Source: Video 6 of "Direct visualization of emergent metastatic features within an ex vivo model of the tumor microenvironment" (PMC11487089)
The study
The authors built the 3MIC, a small culture chamber open to fresh medium on one side only. A layer of "consumer" cells on its ceiling uses up oxygen and nutrients, so conditions become more ischemia-like with distance from the opening. Cell clusters embedded in extracellular matrix (ECM) below can be imaged at any position along this gradient.

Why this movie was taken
It is part of the co-culture experiments. Clusters of mouse SVEC4-10 endothelial cells (SVECs, expressing mCherry, red) share the ECM with mouse bone marrow-derived macrophages (BMDMs, labelled with the dye CMFDA, cyan). Two panels, as labelled: left, "Well-nurtured"; right, "Ischemia". No drug is mentioned for this movie. One frame every 30 min; the printed clock runs from 24.0 to 72.0, read as hours. The consumer cell type is not stated for this movie, and no scale bar is visible in the frames seen.

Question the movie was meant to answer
How do endothelial clusters and the surrounding macrophages behave over time in each of the two regions, and do the regions differ?

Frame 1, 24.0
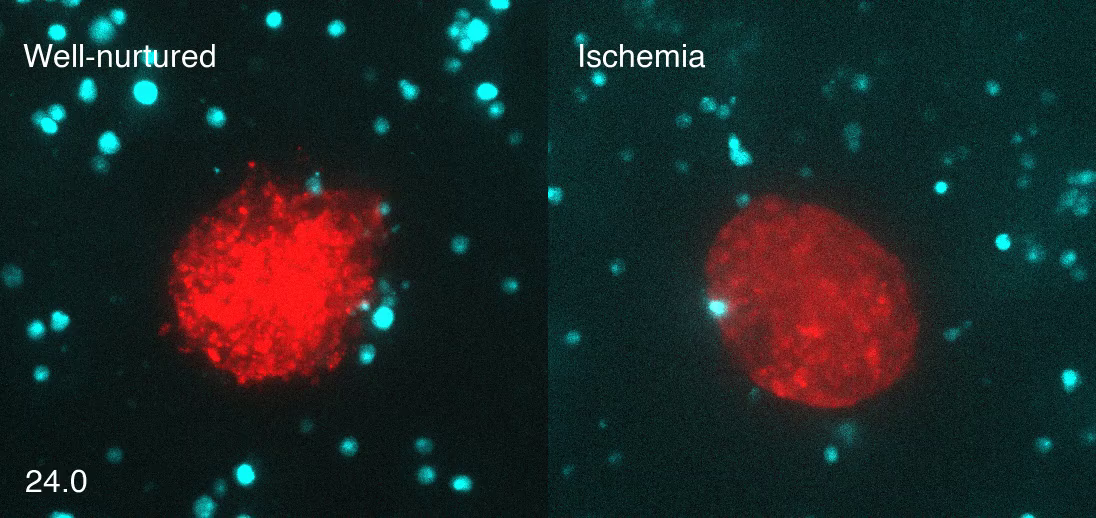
Endothelial cells normally line vessels, held together by VE-cadherin junctions. When tissue runs short of oxygen, hypoxic cells, macrophages among them, typically release VEGF, which loosens those junctions and drives sprouting. Here SVEC clusters share matrix with macrophages, while consumer cells deplete the medium with distance from the opening. The movie asks whether ischemia makes the endothelium spread or sprout, and whether macrophages gather around it.

At 24 h both clusters are still compact, but they already differ. The well-nurtured cluster has a ragged margin of small rounded cells or fragments, suggesting loose cohesion, surface shedding or early outward movement; one frame cannot separate these. The ischemic cluster is a smooth-edged ovoid with no sprouts, as expected if its surface cells adhere tightly. Its mCherry is dimmer and patchy. Lower expression or poor chromophore maturation, a step that needs oxygen (PMC10386293), could do this, but the macrophages there are also faint against a hazier background, so optics may account for much of it, and dimness alone does not show cell death.

Macrophages, which trap CMFDA after their esterases and thiols process it, are mostly rounded and scattered through the matrix in both regions. Several lie against the well-nurtured cluster's flank, and a bright one sits at the ischemic cluster's edge, but neither cluster is infiltrated en masse. Whether these contacts reflect recruitment or chance seeding is still open.

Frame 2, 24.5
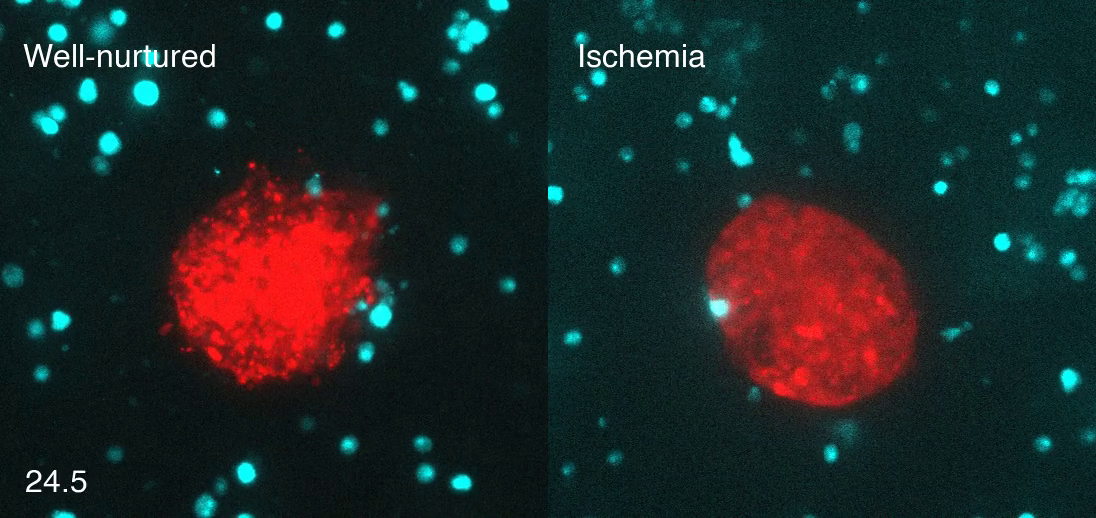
Neither endothelial cluster begins to spread or sprout in this half hour. The well-nurtured cluster keeps the same fringe of small bodies in nearly the same places, so whatever loosened its margin is not actively carrying cells outward at this pace. The ischemic cluster keeps its smooth outline, consistent with surface cells that still hold together.

The macrophages hardly move on their own. Those touching each cluster stay with it, including the bright one at the ischemic edge. The small shifts, a fraction of a cell width, are partly shared: macrophages all around the well-nurtured cluster move slightly inward together, shrinking their spacing by about 0.5%, which looks more like gel traction or settling at the start of imaging than crawling. On collagen gels without a contracting neighbour most macrophages also stay still, while the motile minority average about 1.6 µm/min (PMC6478854), so this quiet state is not unusual and nothing yet points to recruitment.

SVEC mCherry looks brighter and patchier in ischemia, but the CMFDA of nearby macrophages brightens by about 40% as well, so a focus or illumination change is likelier than new protein or reoxygenation.

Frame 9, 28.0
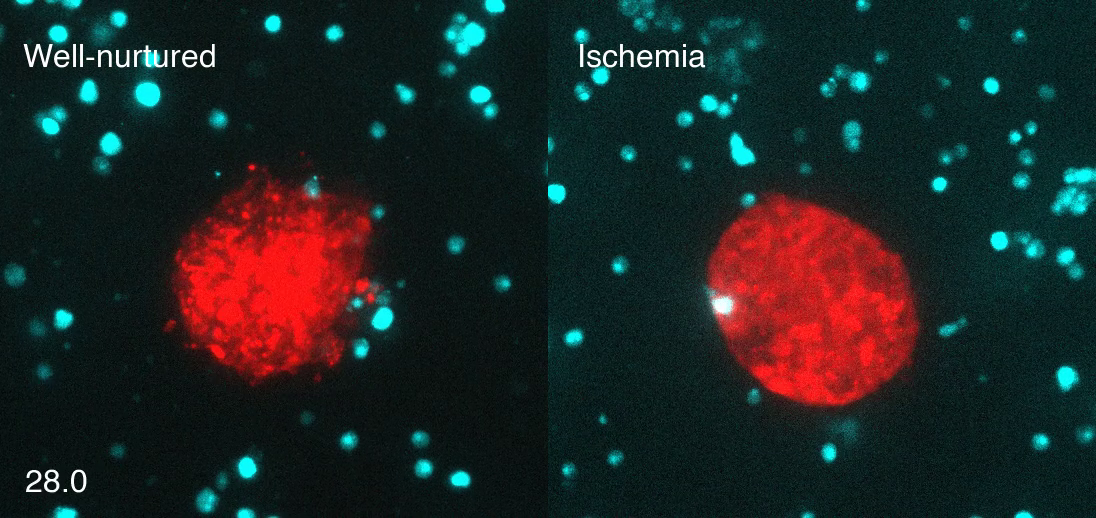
The endothelial clusters have still not sprouted, but both may be pulling on their matrix. Macrophages on opposite sides of each cluster shift toward it together, shrinking their spacing by about 1.2% in 3.5 h around the well-nurtured cluster and only about 0.4% around the ischemic one. Such a coordinated shift fits cells carried by gel under actomyosin traction better than chemotaxis; gel shrinkage or a small scale change could mimic it. The well-nurtured cluster loses nearly a tenth of its outline area as its margin draws in, while the ischemic surface stays smooth.

At the well-nurtured flank, small mCherry bodies become more distinct among the clustered macrophages. These could be shed endothelial fragments, perhaps being engulfed, but uptake is not resolved. The ischemic edge macrophage shifts about a third of its width into the endothelium, beyond what the gel carries, and a faint process extends from it along the margin by 26 h, so it is probably alive and probing.

The ischemic SVECs' mCherry keeps rising, but so does the CMFDA of macrophages throughout that region, by roughly 60%, while the background haze falls. Trapped dye cannot increase that way, so focus or optical clearing explains the brightening better than reporter accumulation. Well-nurtured CMFDA stays steady.

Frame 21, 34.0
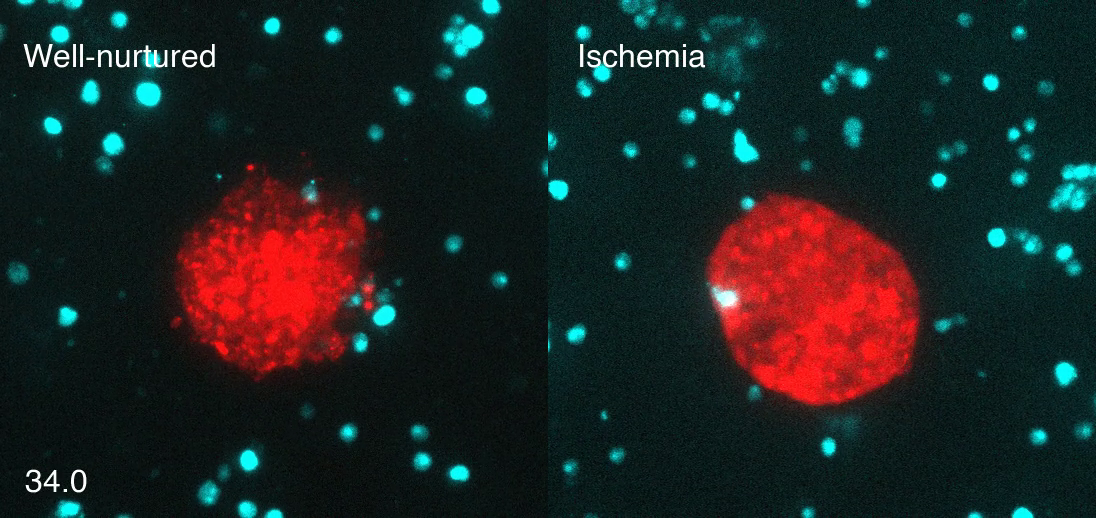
The well-nurtured cluster is probably still contracting its matrix slowly, with no sprouting. Macrophages on opposite sides move toward it again by less than a cell width in 6 h, largely keeping their spacing, as passengers of a pulled gel would. The cluster margin retracts slightly. In ischemia, most of the macrophage motion is a shared drift, with convergence about half as strong, and the endothelial cluster keeps its size and cohesive surface.

The clearest individual behaviour is at the ischemic edge. The macrophage there keeps its process along the margin, which becomes brighter and broader at its base, while the body slides along the edge and a little deeper into a shallow notch in the endothelium, by more than the drift. It is probably alive and probing, but it has not clearly invaded. A second macrophage at the upper margin moves about half a cell width toward the cluster against the drift, so it is either crawling or tethered to the endothelium.

Well-nurtured SVECs lose mCherry signal gradually while nearby CMFDA stays nearly steady, so bleaching, reporter loss or a depth shift fits. The bodies among the flank macrophages dim in parallel, so their fading does not show engulfment. In ischemia, mCherry levels off together with CMFDA, as expected if the earlier rise was optical.

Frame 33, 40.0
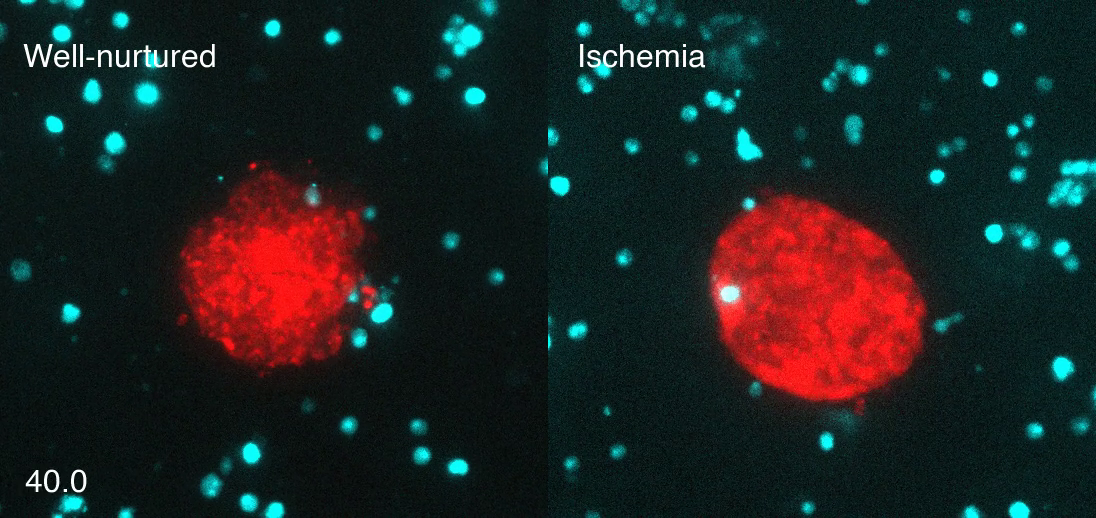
The ischemic endothelium is starting to reshape, mainly at its edge. The macrophage lodged there withdraws its process, nearly gone by 39 h, and rounds up. Its body now sits just inside the cluster outline, where the notch has largely filled. It may have pushed between SVECs, or the SVECs may have closed around it; it could also lie above or below them, so entry is likely but unproven.

On the opposite side, the SVEC margin edges outward while the nearest macrophage moves slightly inward, narrowing their gap. That relative motion argues for local endothelial spreading rather than drift. At the upper margin a faint mCherry-positive tuft rises beside the second macrophage by 39-40 h, and a small beaded projection appears on the lower margin at about 39.5 h. One brief appearance cannot distinguish early sprouts from blebs, an extruded cell or fragments.

The well-nurtured cluster keeps drawing in, with surrounding macrophages again converging like passengers in a contracting gel. Weaker convergence around the ischemic cluster suggests traction there too. Flank macrophages and the mCherry bodies stay together without resolved uptake.

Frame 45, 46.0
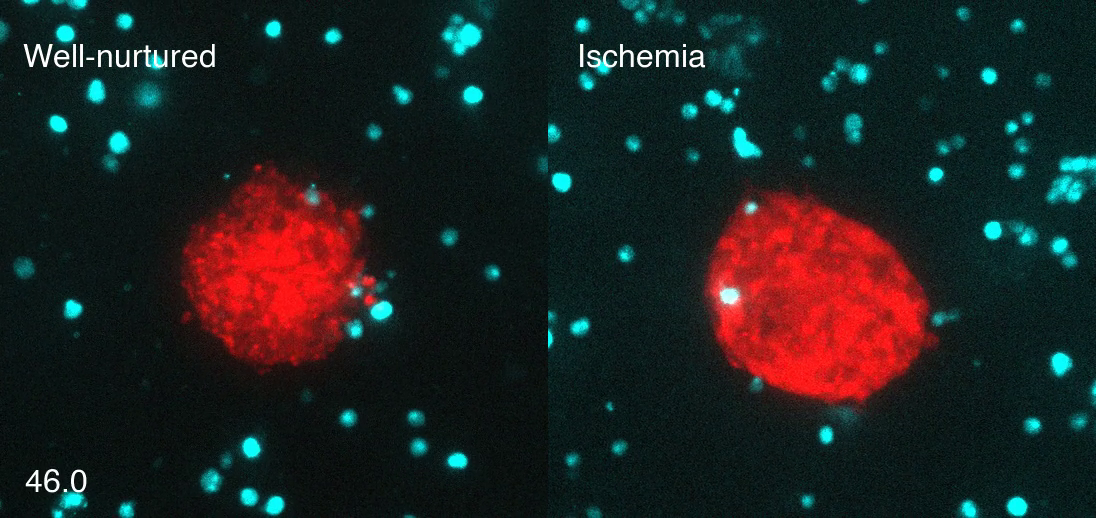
The ischemic endothelium is now loosening and spreading along several parts of its surface, though no long sprout has formed. Its smooth margin becomes scalloped, advances toward the tapered macrophage on the far side and gains a small bump nearby, while another point swells at the lower edge. The small projection seen there at 40 h breaks into separate beads and is gone by about 43 h, more like blebs or debris than a sprout. SVECs are probably sending out short protrusions as local adhesion weakens; hypoxia or macrophage signals could drive this, but neither is tested here.

At the upper margin, a thin SVEC edge curls over the second macrophage, which ends up inside the cluster outline by about 44 h. Both sides contribute: the endothelium advances locally while the macrophage moves inward by about a third of a cell width, so enclosure and macrophage entry cannot be separated. The first faint spikes appear beside it from about 44 h. The first enclosed macrophage stays put.

The well-nurtured cluster remains compact, and its outline has almost stopped shrinking, although surrounding macrophages keep converging slightly, consistent with matrix traction. One macrophage beyond it dims progressively in place and turns diffuse while its neighbours stay bright, so it either lysed and leaked CMFDA or left focus.

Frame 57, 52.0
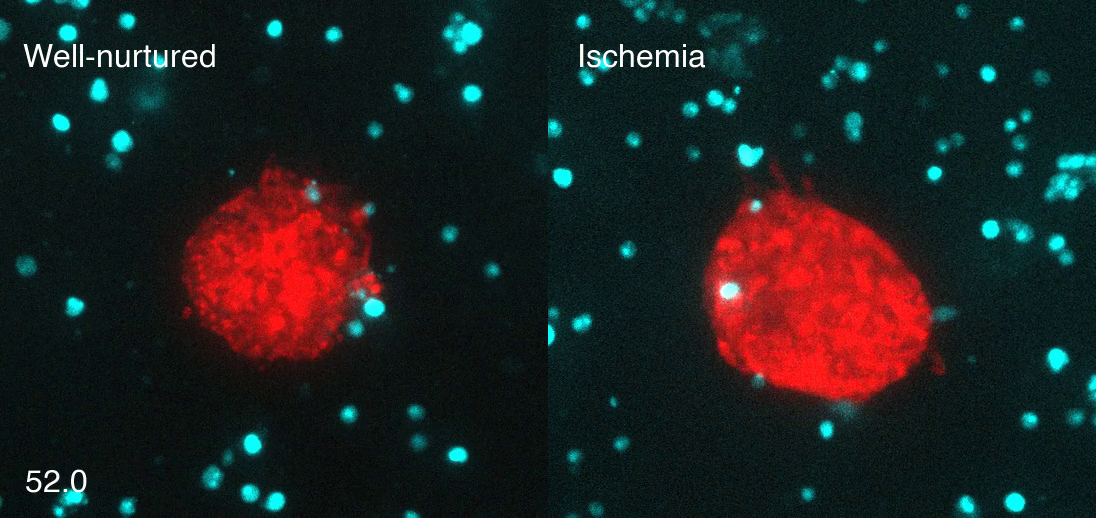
The ischemic endothelium moves from scalloping to sending out slender mCherry-positive protrusions, probably individual SVECs or their processes pulling into the matrix. At its upper margin, the faint spikes lengthen within the first hour or two, one reaching the bright macrophage by about 48 h, and others persist to 52 h, unlike the beads that vanished earlier. On the far side, the bump near the tapered macrophage elongates outward until it looks nearly separate. It could be an escaping cell, or a protrusion whose stalk is too thin or out of plane to see. The tapered macrophage itself touches the advancing margin by about 50 h.

The bright macrophage above contracts and moves about half its length toward the cluster between 46 and 50 h, against the drift, then stops, so it is probably crawling. The first spike is already extending toward it as it starts, but who signals to whom, or whether either does, is unresolved. The enclosed macrophages stay put.

The well-nurtured cluster's upper margin also frays into short points from about 50 h, so protrusion is not exclusive to ischemia. Its outline has stopped shrinking and grows slightly, and convergence of the macrophages around it falls by about half, so its contraction is easing. Its flank macrophages remain beside the mCherry bodies, without resolved uptake.

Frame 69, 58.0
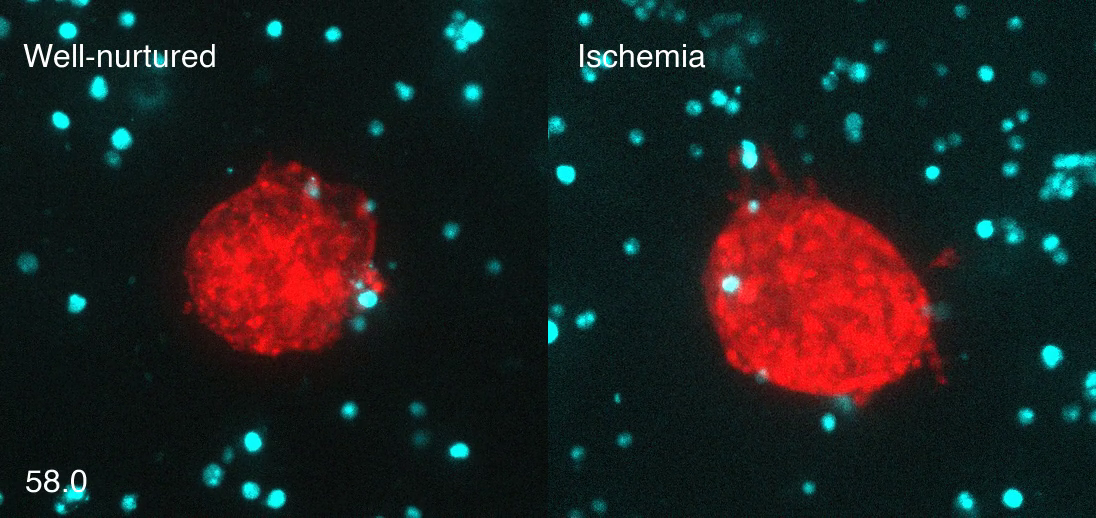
The ischemic endothelium has moved into sustained, multi-site sprouting. The upper spikes lengthen and the strand beside the bright macrophage thickens, while that macrophage elongates but barely changes position, so the SVECs largely close that gap themselves. They may touch in projection; guidance by the macrophage remains a guess. On the far side, a second strand emerges around 54-55 h and lengthens to a thickened, possibly branched tip by 58 h. The lower strand that looked nearly detached now reads as continuous with the cluster, favouring an attached protrusion over an escaping cell. As sprouts multiply, macrophages converge on this cluster faster than before, about 1.3% in 6 h, as expected if invading SVECs pull the gel.

The tapered macrophage begins to overlap the SVEC margin from about 53 h. By 58 h its CMFDA lies in two bodies, one inside the margin and one outside. It may be squeezing in, being enclosed or engulfed, or it may be two cells.

The well-nurtured cluster instead smooths much of its rim, partly through a straight SVEC cord that spans its flank, and its upper points merge into a blunt lobe. Its outline stays slightly enlarged and convergence around it nearly stops. At its flank, the bright macrophage deforms and shifts onto the mCherry bodies around 57-58 h, probably by active crawling, perhaps probing debris, though engulfment is still unresolved.

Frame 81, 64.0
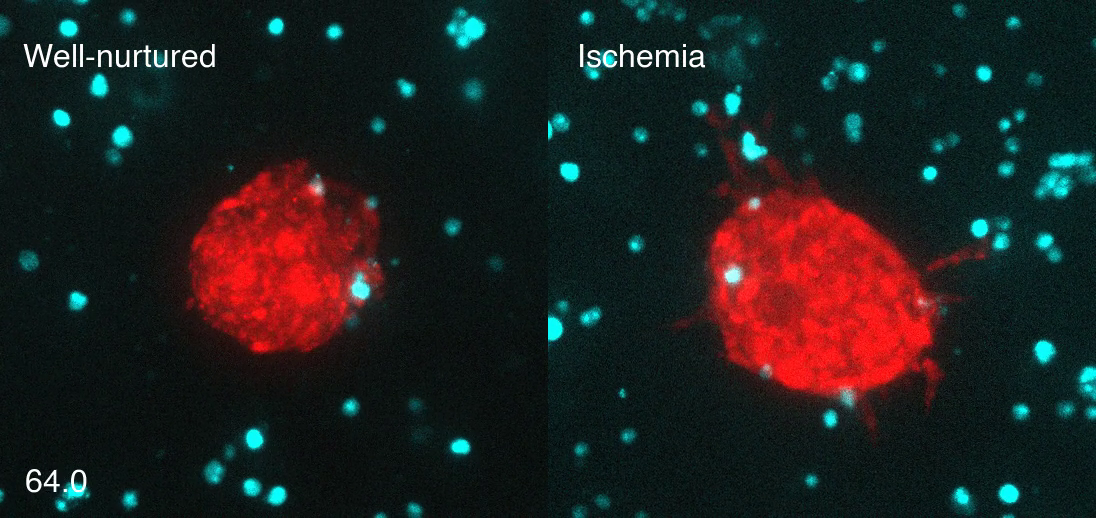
The ischemic SVECs are now invading the matrix from much of the cluster surface, in an angiogenic-like pattern. The upper strands extend past the bright macrophage toward the next group. The far-side strand lengthens into a tether whose tip meets a macrophage by about 63 h. New strands emerge at the opposite flank from about 60 h and on the lower margin from 60.5-61 h, and a thin one is clear beside the tapered macrophage by 64 h. The lower strand starts beside a macrophage that is sharpening into view at the margin, but the flank strand grows where none is close, so local contact is probably not required. In aortic rings, embedded microglia likewise promote sprouting without contact (PMC3018482).

Macrophages on opposite sides keep converging on the ischemic cluster, more strongly still, probably because the sprouts pull the gel. Above, two neighbouring macrophages slide together until they read as one elongated body. The bright one becomes lobed without travelling far. The tapered one's inner body brightens within the SVEC margin while its outer body shrinks, strengthening the case for entry or uptake.

Around the well-nurtured cluster, shared drift continues with almost no convergence. Its upper lobe flattens, its bright flank macrophage moves inward over the rim, either entering or crawling across it, and the neighbour below dims, by leaking dye or leaving focus.

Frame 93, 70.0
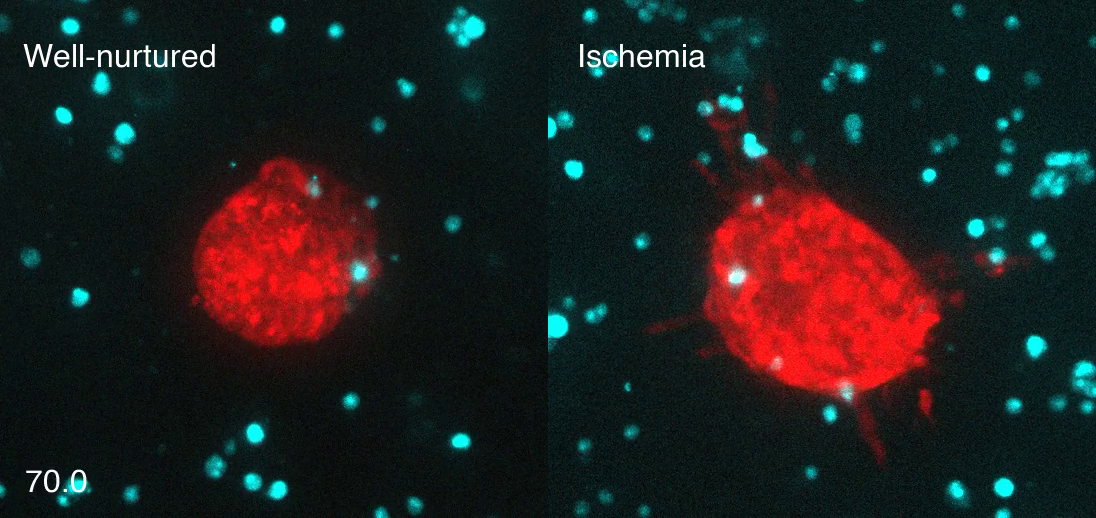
Ischemic endothelial sprouting now combines extension with possible fragmentation. The lower strand and the one on the opposite flank keep lengthening, but the older far-side strand nearest the lower margin thins at its base, leaving a compact mCherry-positive body apart from the cluster by about 68-69 h. An SVEC may have broken free as its rear junctions failed, though a thin or out-of-plane stalk is possible. The far-side tether also becomes patchy behind its persistent tip.

The macrophage that already touched that tip moves about a cell diameter further than its neighbours, staying with the mCherry-positive tip as it shifts, so the two probably travel together; who leads is unproven. Above, the overlapping pair separates again into two macrophages beside the upper strands. The tapered macrophage's outer body is gone by about 66 h and its inner signal stretches along the margin and fades by 69 h, so it moved out of plane, lost dye or was broken down. Another macrophage, long resting against the lower margin, comes to lie fully inside the outline by about 68 h. Continued convergence fits traction by the sprouts.

The well-nurtured cluster raises a smooth, rounded dome but sends out no strands. Macrophages converge modestly again as it shrinks, so contraction has resumed. Its bright flank macrophage travels along the rim, mostly around 65-67 h, which favours surface crawling over entry.

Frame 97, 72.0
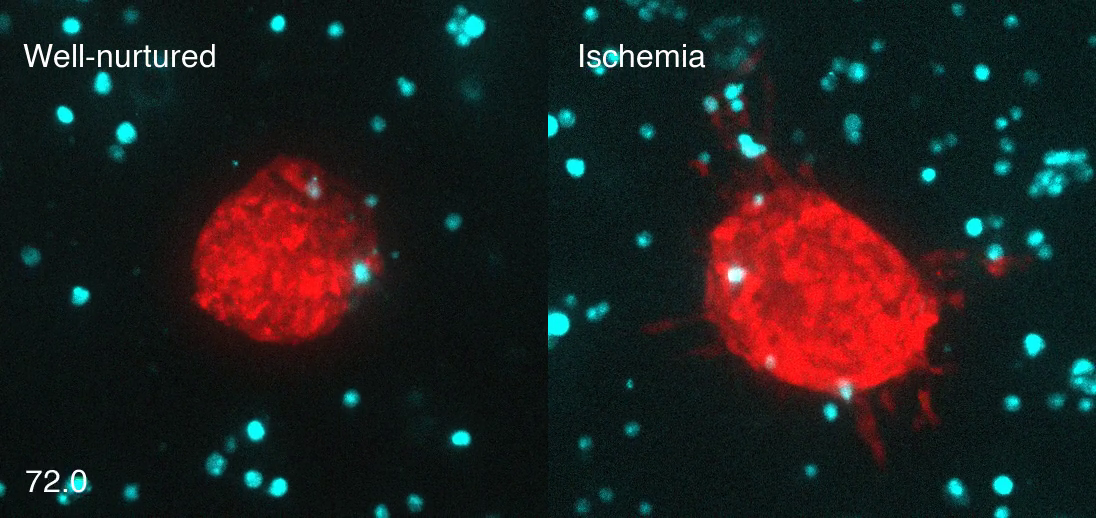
The ischemic SVECs are still invading at the end of the movie. The upper strands lengthen past the macrophage group, where one macrophage shifts outward relative to its neighbours, probably crawling beside the sprouts. On the lower margin, the body that looked detached elongates, and short mCherry-positive strands now lie between it and the cluster. That weakens my suggestion of a broken-free cell and favours a thin or out-of-plane stalk, perhaps with followers. The far-side tip also persists with fine processes and a macrophage against it, but the tether behind it is still patchy, so its connection to the cluster stays unresolved.

The well-nurtured cluster instead reabsorbs its dome over about an hour, leaving a blunt peak without strands. Its cells probably rearranged under cortical tension, and its flank macrophage stays on the rim.

Over 48 h, then, endothelial sprouting was sustained only in ischemia. Macrophages did not infiltrate en masse, but several that began at the ischemic margin came to lie within its outline. Hypoxic or macrophage-derived VEGF, or other soluble factors, could explain the sprouting, but with one cluster per region, and more macrophages in view around the ischemic one, the movie cannot separate those causes.

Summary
Endothelial clusters balance cell-cell adhesion and tension against protrusion into the matrix. At 24 h both SVEC clusters are compact, with a ragged well-nurtured margin and a smooth ischemic one. The well-nurtured cluster loses about a fifth of its outline area by 44 h, pauses with a slight regrowth to about 60 h, then shrinks again and rounds off, ending about a quarter smaller. Macrophages around it converge like passengers in a contracting gel, suggesting actomyosin traction, although gel shrinkage or cell loss could contribute. Its upper protrusions between about 50 and 71 h merge or retract.

The ischemic SVECs hold a smooth edge through 34 h, reshape from about 40 h and become scalloped by 46 h. Slender spikes appear from about 44-47 h and persist. Sprouting spreads to several sites by 58-64 h, and strands are still extending at 72 h, probably as invading cells with followers. Local junction loosening and VEGF signalling are plausible drivers, but neither is visible here.

Most macrophages in both regions stay rounded and move little. A few near the clusters change shape or probably crawl. There is no mass infiltration, but at least four that began at the ischemic margin come to lie within the cluster outline, through entry, enclosure or overlap in depth.

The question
The movie answers this partly. The endothelial difference is clear for these two clusters: both lack sprouts at 34 h, the ischemic margin is scalloped at 46 h, and by 64 and 72 h only the ischemic cluster has long strands while the well-nurtured one is smaller and rounded. A companion movie of SVECs mixed with tumor cells and macrophages shows the same direction, with earlier and wider spreading in ischemia, although its well-nurtured SVECs loosen somewhat too.

The macrophage difference is weaker. Most move with the matrix in both regions. One crawls onto the well-nurtured rim by 64 h; in ischemia several are incorporated at the margin, and others lie beside the upper and far-side sprouts, where sprout growth closes much of the distance. With one cluster per region, uneven macrophage numbers and no macrophage-free control, the movie cannot say whether ischemia, macrophages or starting cluster state caused the sprouting.

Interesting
First, ischemic sprouting begins only after 16-23 h of imaging, then appears at many sites. A slow hypoxic response or gradual build-up of a soluble factor could set this delay. I am confident of the timing but not the cause: in other 3D cultures acute hypoxia boosts sprouting through reactive oxygen species without HIF (PMC11729260), while two weeks at 1% oxygen blocks it (PMC4973926). A HIF reporter, antioxidants, VEGFR2 blockade and clusters without macrophages would test it.

Second, some sprouts start far from any visible macrophage, while the upper strands extend among several and the far-side tip travels with one. Contact may be unnecessary for initiation yet still guide or stabilize strands. In aortic rings, embedded microglia stimulate sprouting through a soluble factor distinct from VEGF-A (PMC3018482). My confidence is moderate, since out-of-plane macrophages could be missed. Volumetric imaging and local macrophage ablation would help.

Third, inward gel movement changes sides. Macrophage spacing shrinks by about 7-9% in both regions overall, but mostly before 48 h around the well-nurtured cluster and increasingly after 50 h around the ischemic one, as it sprouts. That fits traction first by a compacting cluster and later by invading strands. Macrophages can follow such moving matrix on collagen (PMC6478854). I am fairly sure of the timing, less of the cause; tracer beads with a myosin inhibitor would test it. The early ischemic mCherry rise is not good evidence of cell activity, because CMFDA in macrophages more than doubles at the same time, pointing to focus or optics. Well-nurtured mCherry does fade while CMFDA holds steady, from bleaching, depth change or cell loss.

